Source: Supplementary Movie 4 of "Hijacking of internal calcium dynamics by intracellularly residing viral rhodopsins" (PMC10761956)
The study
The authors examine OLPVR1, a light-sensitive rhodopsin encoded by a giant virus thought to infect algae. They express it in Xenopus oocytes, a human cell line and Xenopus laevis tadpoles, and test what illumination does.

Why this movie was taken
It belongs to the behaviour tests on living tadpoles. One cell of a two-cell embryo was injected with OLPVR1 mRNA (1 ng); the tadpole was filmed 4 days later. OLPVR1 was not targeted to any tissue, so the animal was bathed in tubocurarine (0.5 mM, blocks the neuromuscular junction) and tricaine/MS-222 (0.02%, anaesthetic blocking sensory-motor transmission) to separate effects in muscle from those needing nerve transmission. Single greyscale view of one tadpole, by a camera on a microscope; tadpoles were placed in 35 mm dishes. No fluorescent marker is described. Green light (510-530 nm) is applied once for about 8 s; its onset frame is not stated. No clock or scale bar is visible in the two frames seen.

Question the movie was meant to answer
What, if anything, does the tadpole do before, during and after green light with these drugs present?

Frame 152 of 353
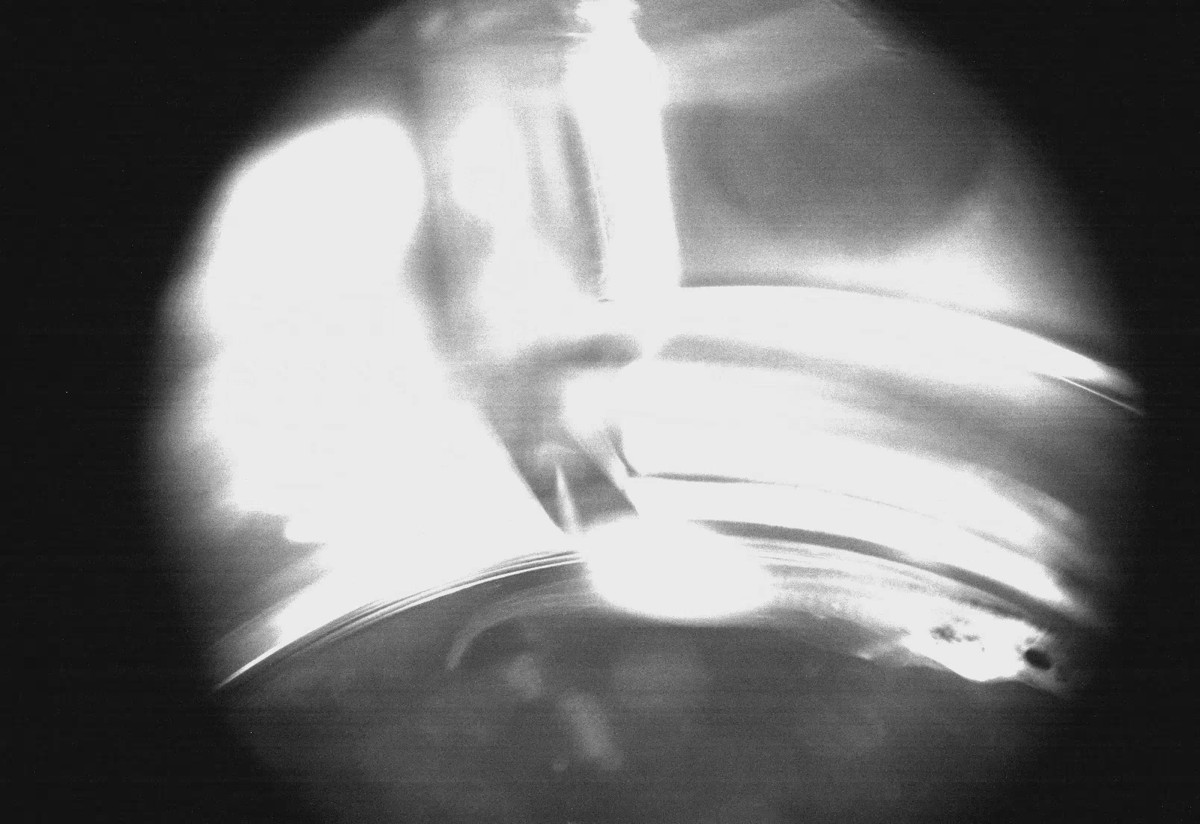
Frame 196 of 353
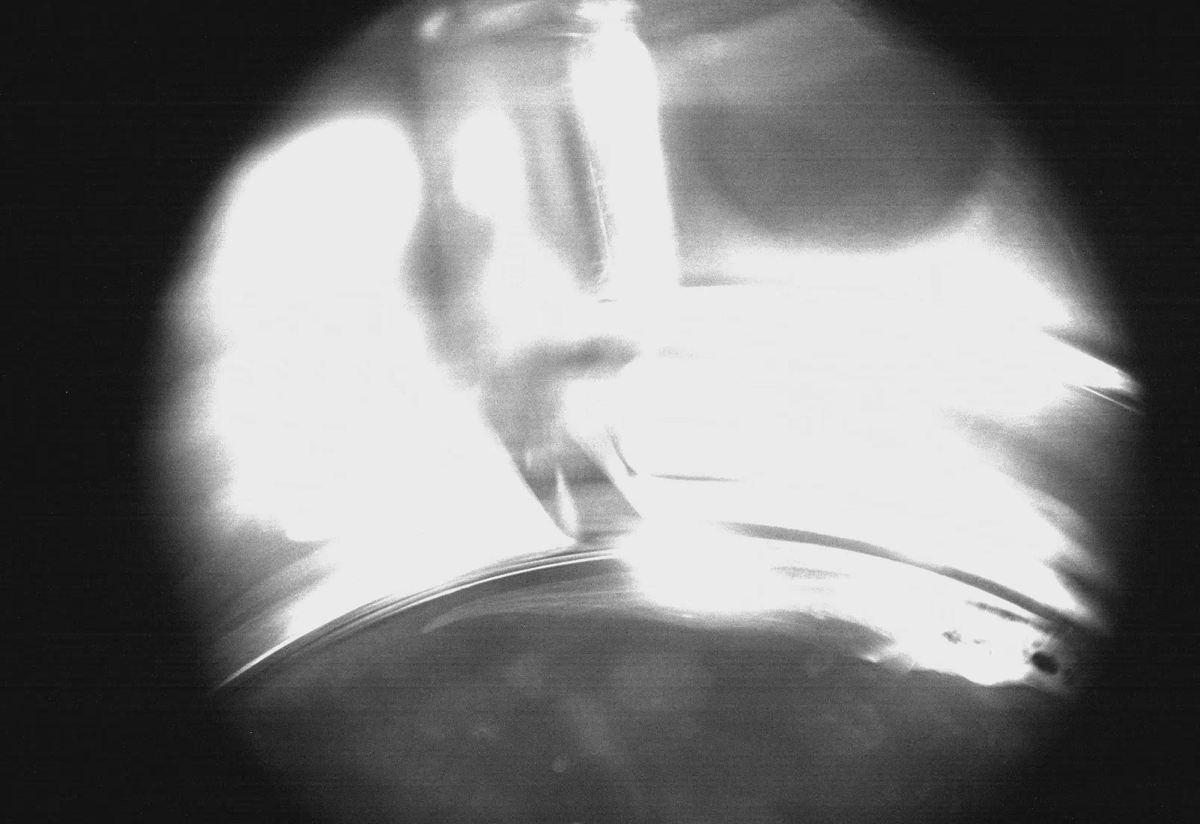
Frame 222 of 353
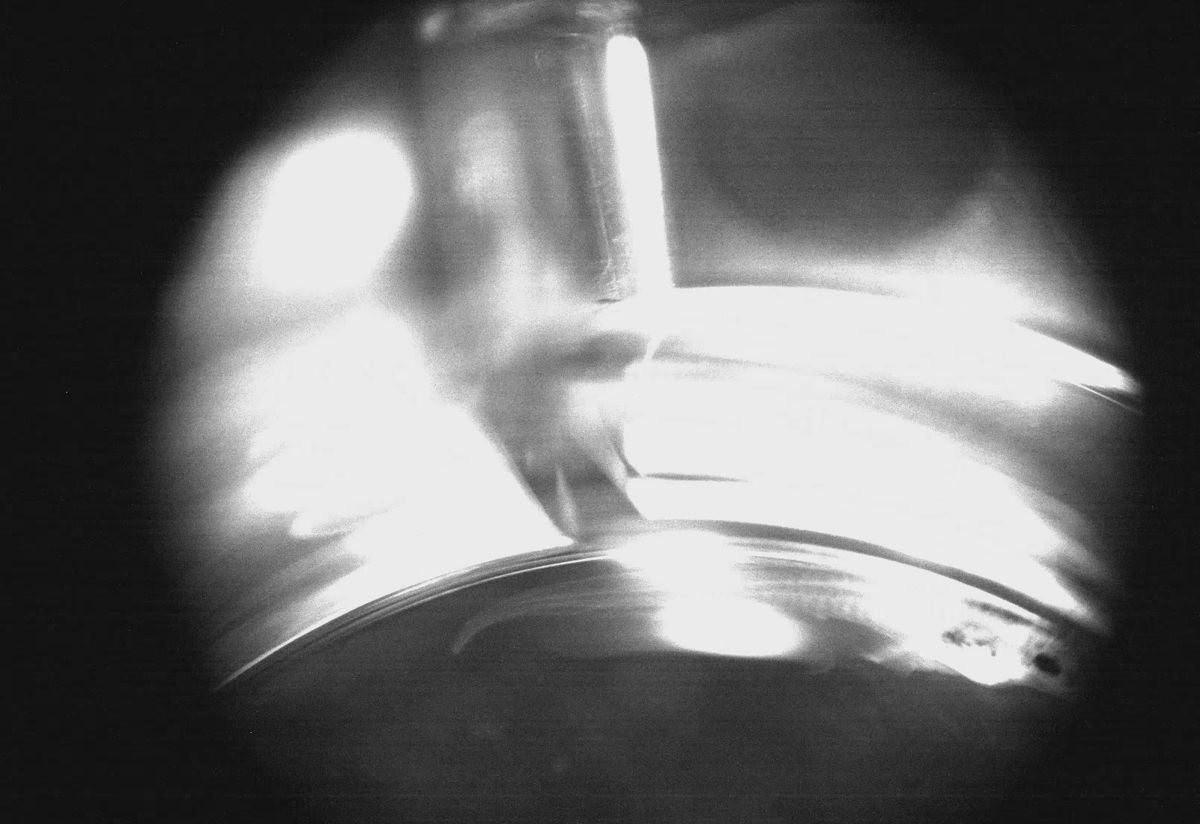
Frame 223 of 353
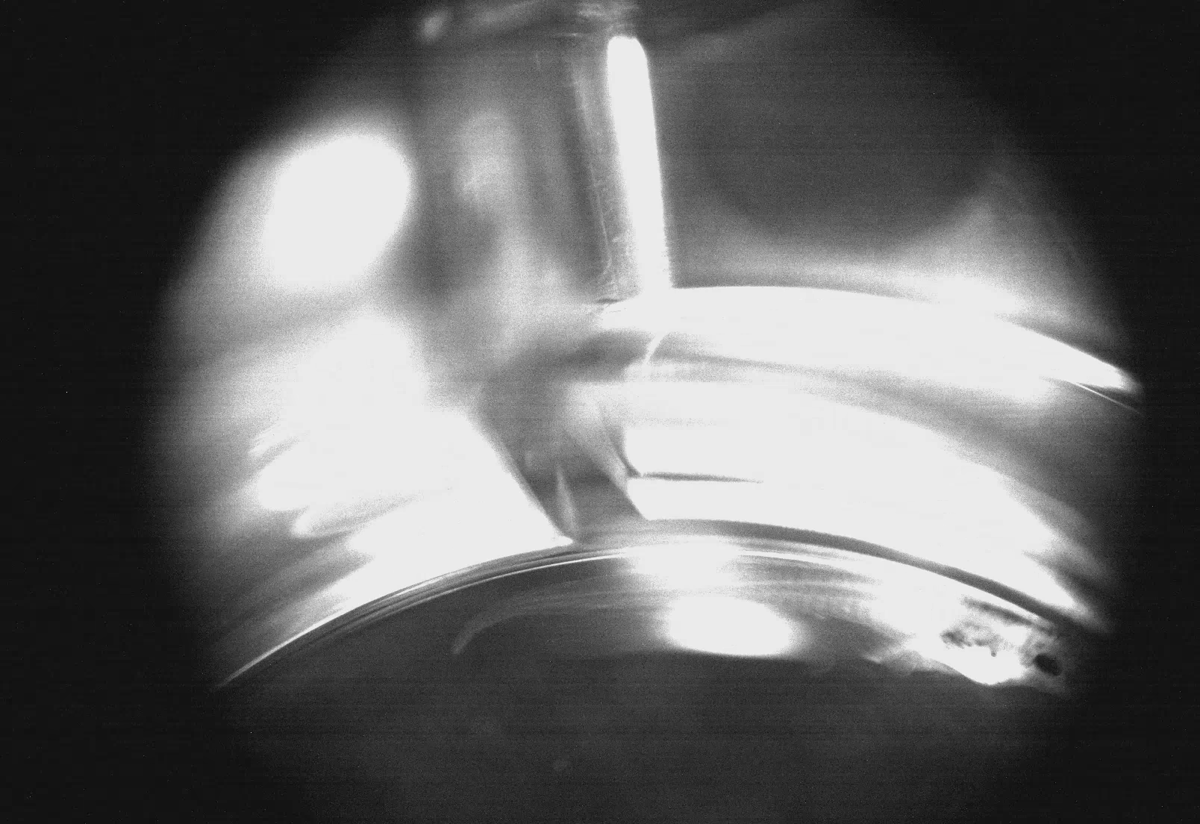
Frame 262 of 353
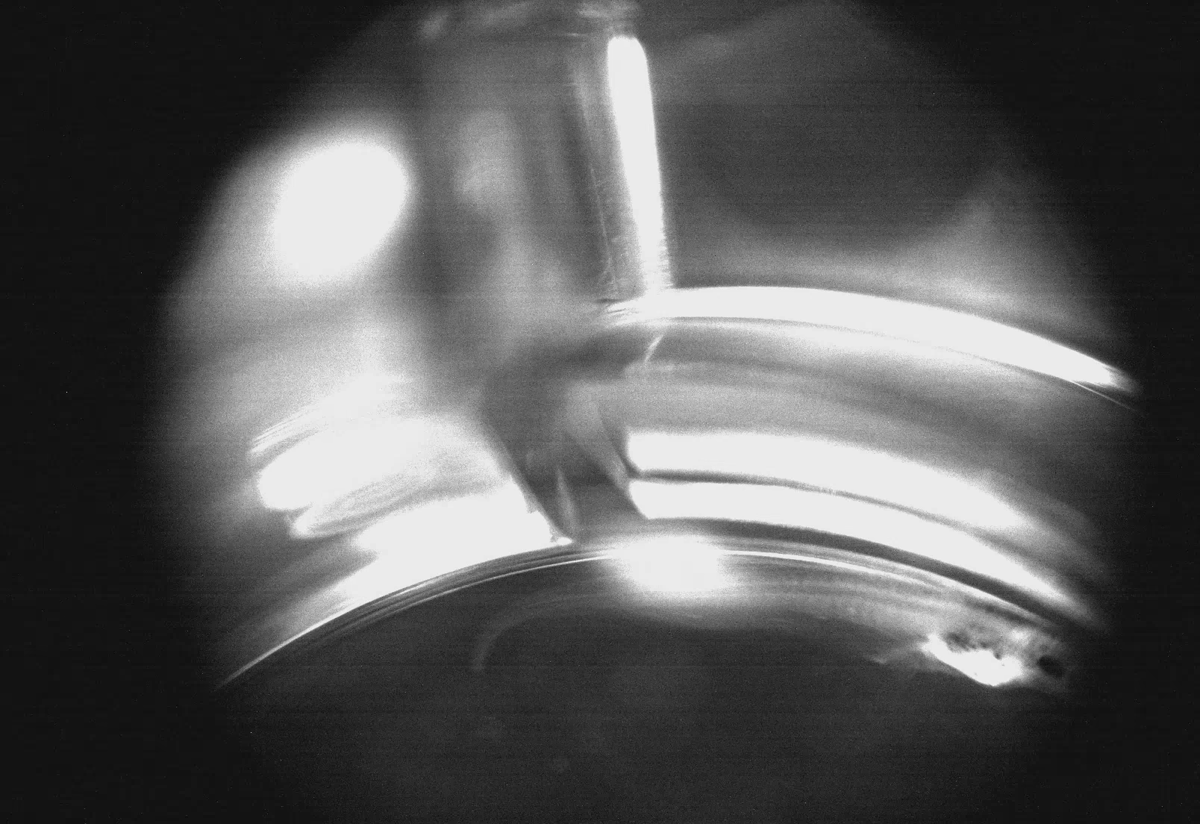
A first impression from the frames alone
The contraction relaxes in continuing light, then rebuilds more slowly toward the same side. Seen: the hook opens from about 153 to 174 while the animal remains strongly lit. The tail stays nearly straight to about 196, then curls again to the same side from about 200 to 222. The second curl forms over many more frames than the first. Known: in frog muscle, contractures under prolonged depolarisation relax spontaneously as excitation-contraction coupling inactivates, and they can be reprimed by repolarisation. Inference: OLPVR1 could cause a similar cycle. Slow calcium release and reuptake, or different fibres taking turns, would also fit. Simple one-way desensitisation does not explain the renewed bend.

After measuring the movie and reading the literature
Tail uncurls in light, then slowly curls again
In one drug-paralysed tadpole carrying a viral light sensor, during one lamp exposure, the tail curled, uncurled while the lamp was still on, and then slowly curled again as the picture dimmed; the cause is untested.

The cause could not be tested: there is one drugged tadpole, one exposure, a lamp that moves, and no calcium or voltage record. What follows is secure only for the movement.

With its nerves unable to drive its muscles, the tadpole hooked its rear tail away from the dish wall when the green lamp came on. The first reader saw the hook open and return while the lamp was still on. That is real, 1 of 1 drugged exposures. The tip moved about 50 px in some 7 frames (113-120), peaked at 142-150, straightened to near rest by 174-194, and hooked again from 197, regaining the first depth only at about 256. The angle of the last stretch of tail agrees: 65, 26 and 69 degrees at frames 150, 192 and 254. The animal slid slowly in one direction, so drift does not explain the reversal.

'Continuing light' is true but not steady. Brightness crept up on the head side while the tail opened and fell from about frame 193, as the second bend began. The first reader's refuting condition, light lost during the opening and regained after 200, was not met; the change ran the other way. Yet the proxies are poor: the field is saturated, room light fell too, and the agreement beside the tail was weak (-0.39, against -0.90 at the head). The hook also deepened between 238 and 256 with brightness nearly flat, which counts against dimming as the whole story.

Relaxation in unbroken light is ordinary: in mouse muscle with channelrhodopsin-2, continuous light gives a peak that falls to baseline, and the source paper's oocyte currents fade in light. Fading release of stored calcium is my preferred but inferred cause of the opening. Against it, calcium in HEK cells held a plateau for about 15 s. Voltage-driven repriming is less apt, since this protein works at the store membrane. The rebend may be partial recovery, changing light, or muscles taking turns. Its return to the same side says little, because the wall blocks the other.

The other movies do not repeat it. In undrugged Movie 3 the full cycle appears in 0 of 4 green pulses: two hold their curl, one partly relaxes as light falls, and one curls strongly after light-off. The LacZ control showed no tail bend in the frames viewed. The paper scores only 'tail flicking' and shows one lit still. What is left as new is a slow second bend seen once, worth a fixed-beam test with and without step-down dimming.

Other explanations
(1) Lamp movement shifts light between left/right or front/back muscle. For: reflections and shadows move, head brightness tracks bend at rho -0.90. Against: brightness beside the tail almost flat during opening, rho only -0.39. About 0.25, overlaps the favoured view. (2) Light loss at the tail causes the opening and recovery the rebend: opposite order measured in the proxies; about 0.05. (3) Antagonist contraction or different fibres taking turns. For: one view cannot exclude it. Against: tail stops near its resting line and opens at about the passive rate; about 0.15. The dish wall blocks the other side, so 'same side' says little. (4) Roll, drift or wall contact changing the projected curve. For: animal slides, single view. Against: reversing 40 px tip motion with one-way eye motion; about 0.08. (5) Residual nerve-driven movement. For: undrugged Movie 3 curls after light-off, and block in this very animal is not shown. Against: slow smooth bends, no swimming or twitching; about 0.1. (6) Exposure artefact: bend seen in unsaturated tail pixels; about 0.02.

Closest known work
Nearest: PMC4475236 (opened by keyword): ChR2 mouse skeletal muscle; continuous light gives an initial peak then decline to basal force, and vocal cords open then re-close. Same: relaxation in unbroken light. Differs: surface channel, depolarisation; no slow second contraction in the passages read. Left as new: only the slow rebend, seen once, with the light changing. PMC6107701 (opened by keyword): ER/SR-targeted channelrhodopsin raises calcium in C2C12 myoblasts; no animal movement in the passages read. PMC4633712 (abstract only): ChR2 muscle, force set by light. PMC10761956 (source): bend and oocyte desensitisation, no cycle. Searches for contracture inactivation and repriming returned no such paper; that literature is cited as established knowledge only.

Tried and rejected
First eye tracker drifted to the crop edge, replaced in a check. Light loss at the tail as cause of opening: not supported by a check. Drift as cause: not supported by a check. Conversion to seconds: rejected, because lit frames against quoted durations (about 193/8 s, 848/30 s, 1685/35 s) imply different rates, so timings are in frames. Floor-spot contrast as a room-light proxy was unstable, so green and room light could not be separated. Base-minus-tip bend angle was noisy and did not show the cycle cleanly; tip-segment angle and tip position were used. Dimming as sole trigger: weakened by continued bending at flat brightness, frames 238-256.

